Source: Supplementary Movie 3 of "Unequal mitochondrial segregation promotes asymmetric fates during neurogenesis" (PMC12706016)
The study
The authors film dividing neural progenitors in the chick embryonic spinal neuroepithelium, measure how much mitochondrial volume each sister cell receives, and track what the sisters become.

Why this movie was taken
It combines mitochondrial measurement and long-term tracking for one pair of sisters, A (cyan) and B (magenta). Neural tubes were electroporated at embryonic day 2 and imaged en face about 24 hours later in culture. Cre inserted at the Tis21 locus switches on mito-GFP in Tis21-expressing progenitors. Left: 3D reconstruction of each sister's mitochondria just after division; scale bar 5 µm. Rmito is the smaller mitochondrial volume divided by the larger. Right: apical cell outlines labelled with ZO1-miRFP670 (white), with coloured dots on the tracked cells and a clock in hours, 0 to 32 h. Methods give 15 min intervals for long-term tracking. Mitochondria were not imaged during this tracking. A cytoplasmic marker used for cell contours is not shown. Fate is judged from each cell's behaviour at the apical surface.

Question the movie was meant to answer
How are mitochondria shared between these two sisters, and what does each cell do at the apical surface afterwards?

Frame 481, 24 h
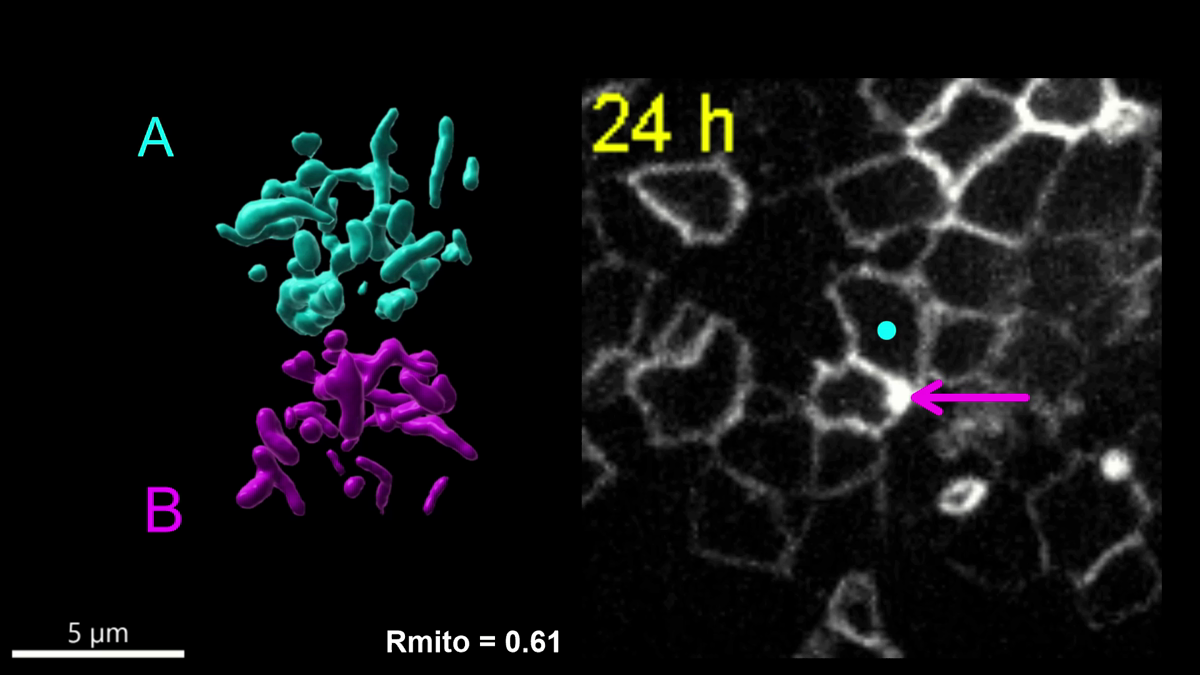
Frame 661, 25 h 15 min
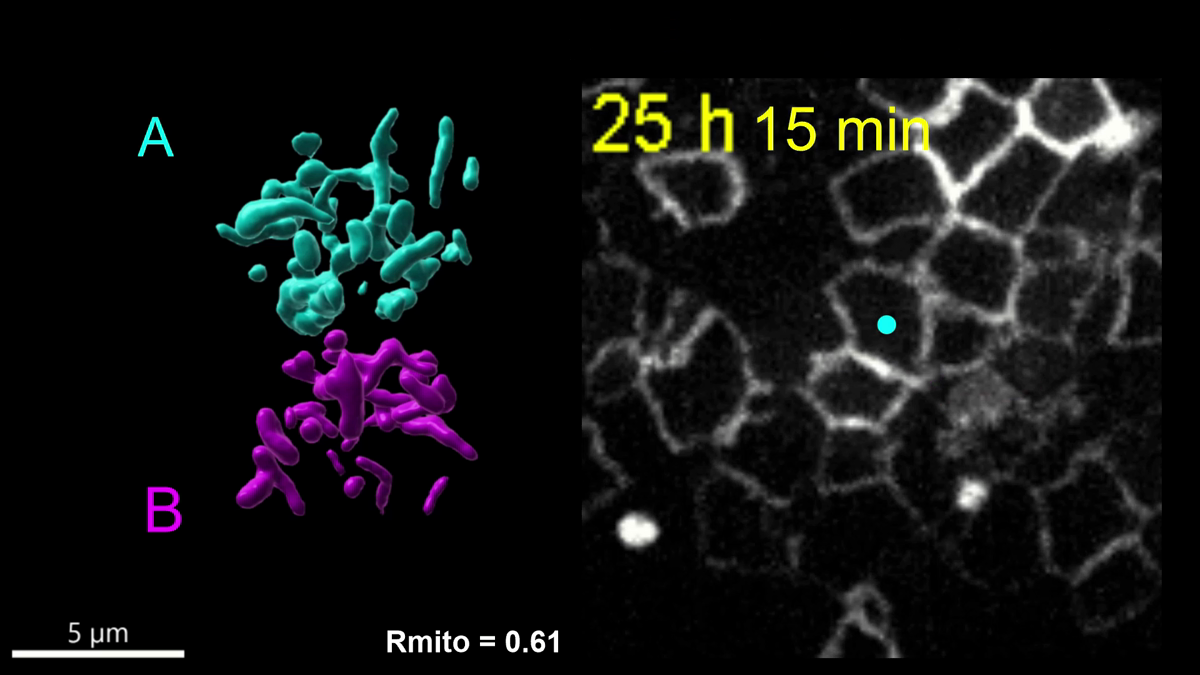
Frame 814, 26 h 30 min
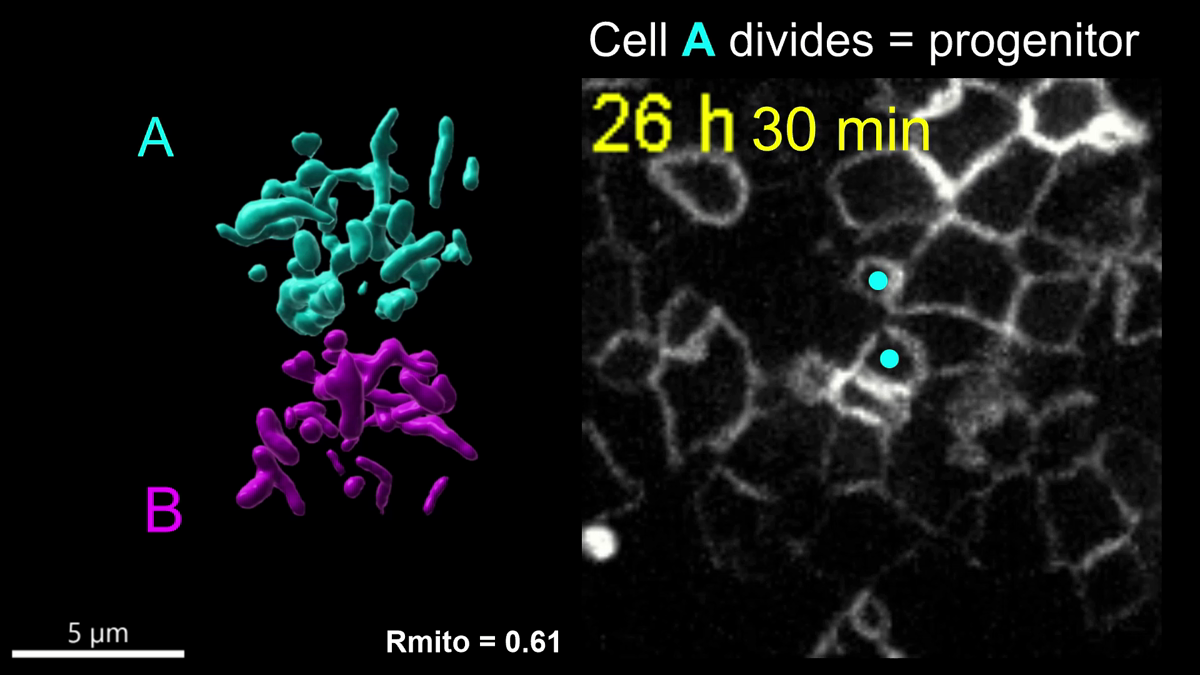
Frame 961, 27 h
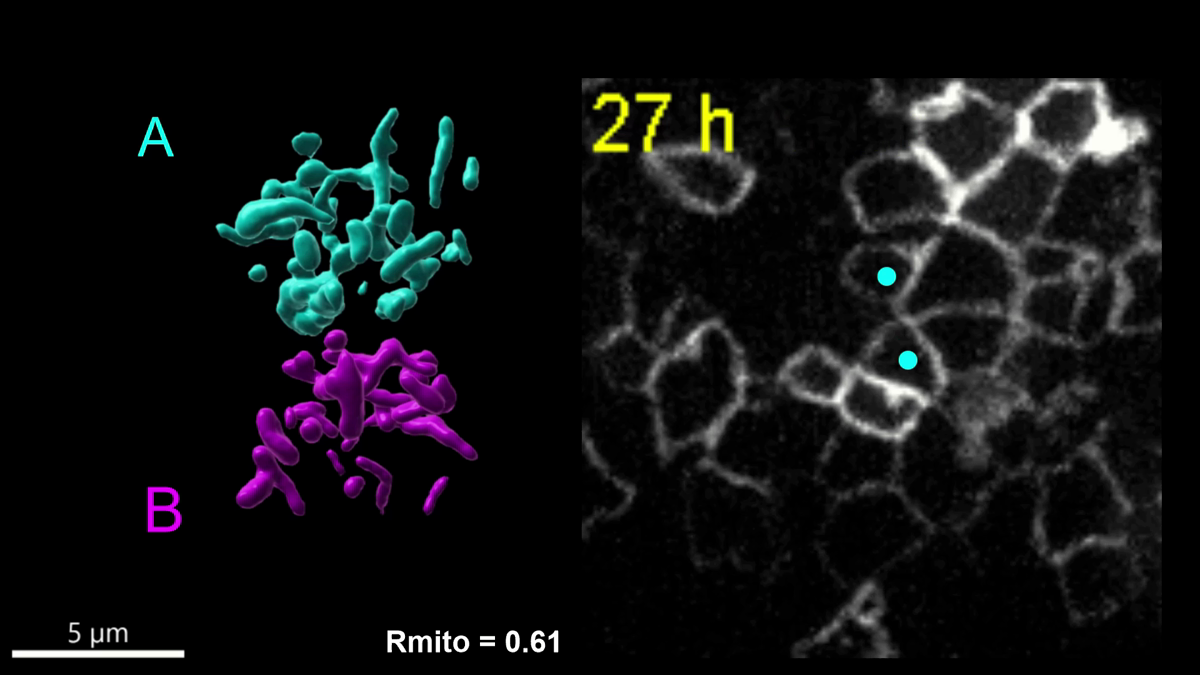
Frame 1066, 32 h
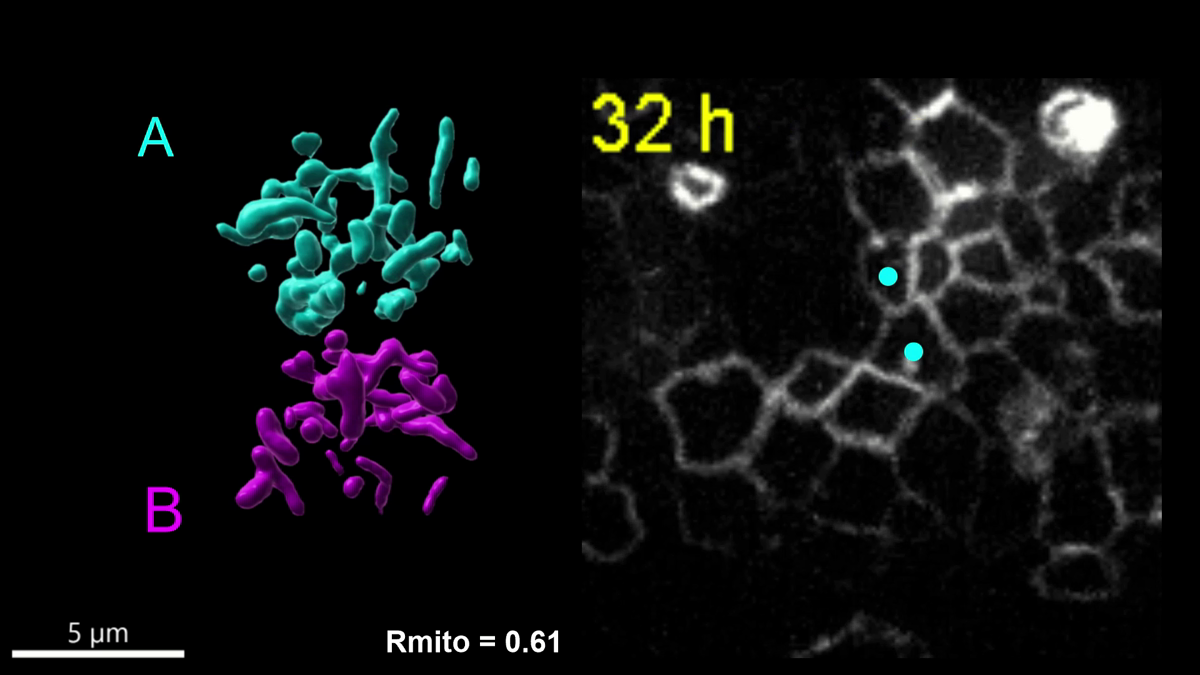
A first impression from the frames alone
A and its flanking cell apparently divide within the same 15 min, although neither had divided for about 26 h. Both outlines swell and blur at 25 h 45 min to 26 h. At 26 h 15 min each is replaced by two small, ZO1-rich faces, and all four reopen together by 27 h. The flanking cell was already present at 0 h, small and with clumped ZO1 near the sisters' contact, and no division of it is described before this. Its interval is therefore at least about 26 h, unless it was mistracked. Synchrony this tight could reflect a recent shared ancestor (cousins), mechanical coupling between adjacent mitoses, or chance. Relatedness is inference.

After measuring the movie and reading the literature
Two touching progenitors divide within one 15-minute frame
In one film of the embryonic chick spinal cord, a tracked progenitor and one unlabelled neighbour that shares an edge with it both split within the same 15-minute frame, after at least 26 hours without dividing, but a single such event is compatible with chance.

Two limits come first. No chromatin was imaged, so mitosis is read from cell outlines; and the test that would separate chance from kinship or coupling, a population of touching, related and random pairs, could not be run. The count is one certain event.

Spinal cord progenitors divide at the apical surface, where a division appears as a rounding, blurring outline followed by two small faces. At 25:30 h tracked cell A and flanking cell F are single outlines sharing one bright edge. At 25:45-26:00 both go diffuse, F slightly ahead, and at 26:15 four small ZO1-rich faces replace them. These persist to 32 h. The signal loss is mostly confined to A and F; four other regions change by at most about 13% in peak signal. Blur alone would not suffice: a cell beside dividing Movie 4 B blurs and reopens as one, and A and F themselves blur at about 21-22 h without dividing. The lasting two-plus-two faces are the stronger evidence.

F can be followed from the start without an earlier division. The published figure adds what the movie leaves out: while A and B's mother was still one rounded cell, F was already a separate small cell. F is therefore not a sister and was born earlier than A. Its daughters are visible, unlabelled, in the 26 h panel. The passages found in the text, Methods, supplements and review file do not discuss it.

The cause is untested. With assumed 16-26 h cycles and three to six neighbours, a neighbour divides in the same 15-minute bin about 3-9% of the time, and within one bin either side 8-25%. The case was chosen because it looked striking. Across the three tracked divisions in the movies opened, one has a certain synchronous neighbour, one a possible neighbour too faint to prove, and one none. Movie 4's sisters divide about 4.5 h apart, so shared ancestry alone need not give 15-minute precision, though that is a single pair. The possible second case counts against chance; the negative case counts for it.

Cousins in culture do have correlated cycles (PMC7018508), so kinship is possible, but no pedigree is available. Coupling through the shared edge, or after B left the shared corner about an hour earlier, is equally untested.

The observation stands; its meaning is open, and chance is the most likely account. The useful test is in the authors' 58 tracked pairs: score every division of touching and non-touching cells, and use the 3-minute phase to find births.

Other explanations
1) Related cells (cousins) with similar inherited cycles, about 20%. For: both bright for ZO1, touching, long intervals; F may be young at 0 h (small, clumped). Cousin cycle lengths correlate in cultured lines (PMC7018508). Against: no pedigree; bright ZO1 only means plasmid was received; F was born before A; Movie 4 sisters (n = 1 pair) 4.5 h apart.
2) Local coupling (mechanical, gap-junction, or following B's exit from the A-F-B corner about 25 h), about 8%. For: shared edge; B left that corner about 1 h earlier (the description says 24 h). Against: both cells must already have been late in their cycles; single event; no perturbation.
3) F did not divide and only blurred beside a mitotic cell, about 4%. For: the cell next to dividing Movie 4 B blurs at 26:00 and reopens as one, and A and F blur at about 21-22 h without dividing, so blur alone is not evidence. Against: F gives two separate faces that persist about 6 h.
4) F mistracked, or an unseen earlier division, about 3%. Against: continuous bright outline.
5) Global focus or display artefact: not supported; control regions change little.

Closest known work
PMC7018508 (passages opened) is the nearest paper opened: cycle lengths of first and second cousins correlate in neuroblastoma and mouse embryonic stem cell trees. Same: relatives may divide at similar times. Differs: culture, measured pedigrees, population data. What is left as new is only one described adjacent pair in chick spinal neuroepithelium, without pedigree or statistics. PMC10570144 (abstract only): chick and mouse neuroepithelium, apical constriction tied to a cell's own mitosis. PMC8933001 (abstract only): mitotic wave among neighbouring Drosophila sensory precursors. Cycle synchrony among clonally related ventricular-zone cells in rodents is recalled from memory; my search did not retrieve it, so it is only a lead.

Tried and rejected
Held video frames: real, but the event spans distinct images. Global focus loss: not supported by control regions. F as sister of A or B, and F born together with A: rejected by Fig. 2d's pre-division panel, though how much earlier F was born is unknown. A lower-left bright cell that shrinks away by about 17 h was considered as F's sister, making a parallel PN pair; no birth is seen, so not claimed. Divisions at the far left and top left at about 20-21 h were seen but not resolved well enough to measure a rate; they also suggest that divisions close in time occur in cells that do not touch.

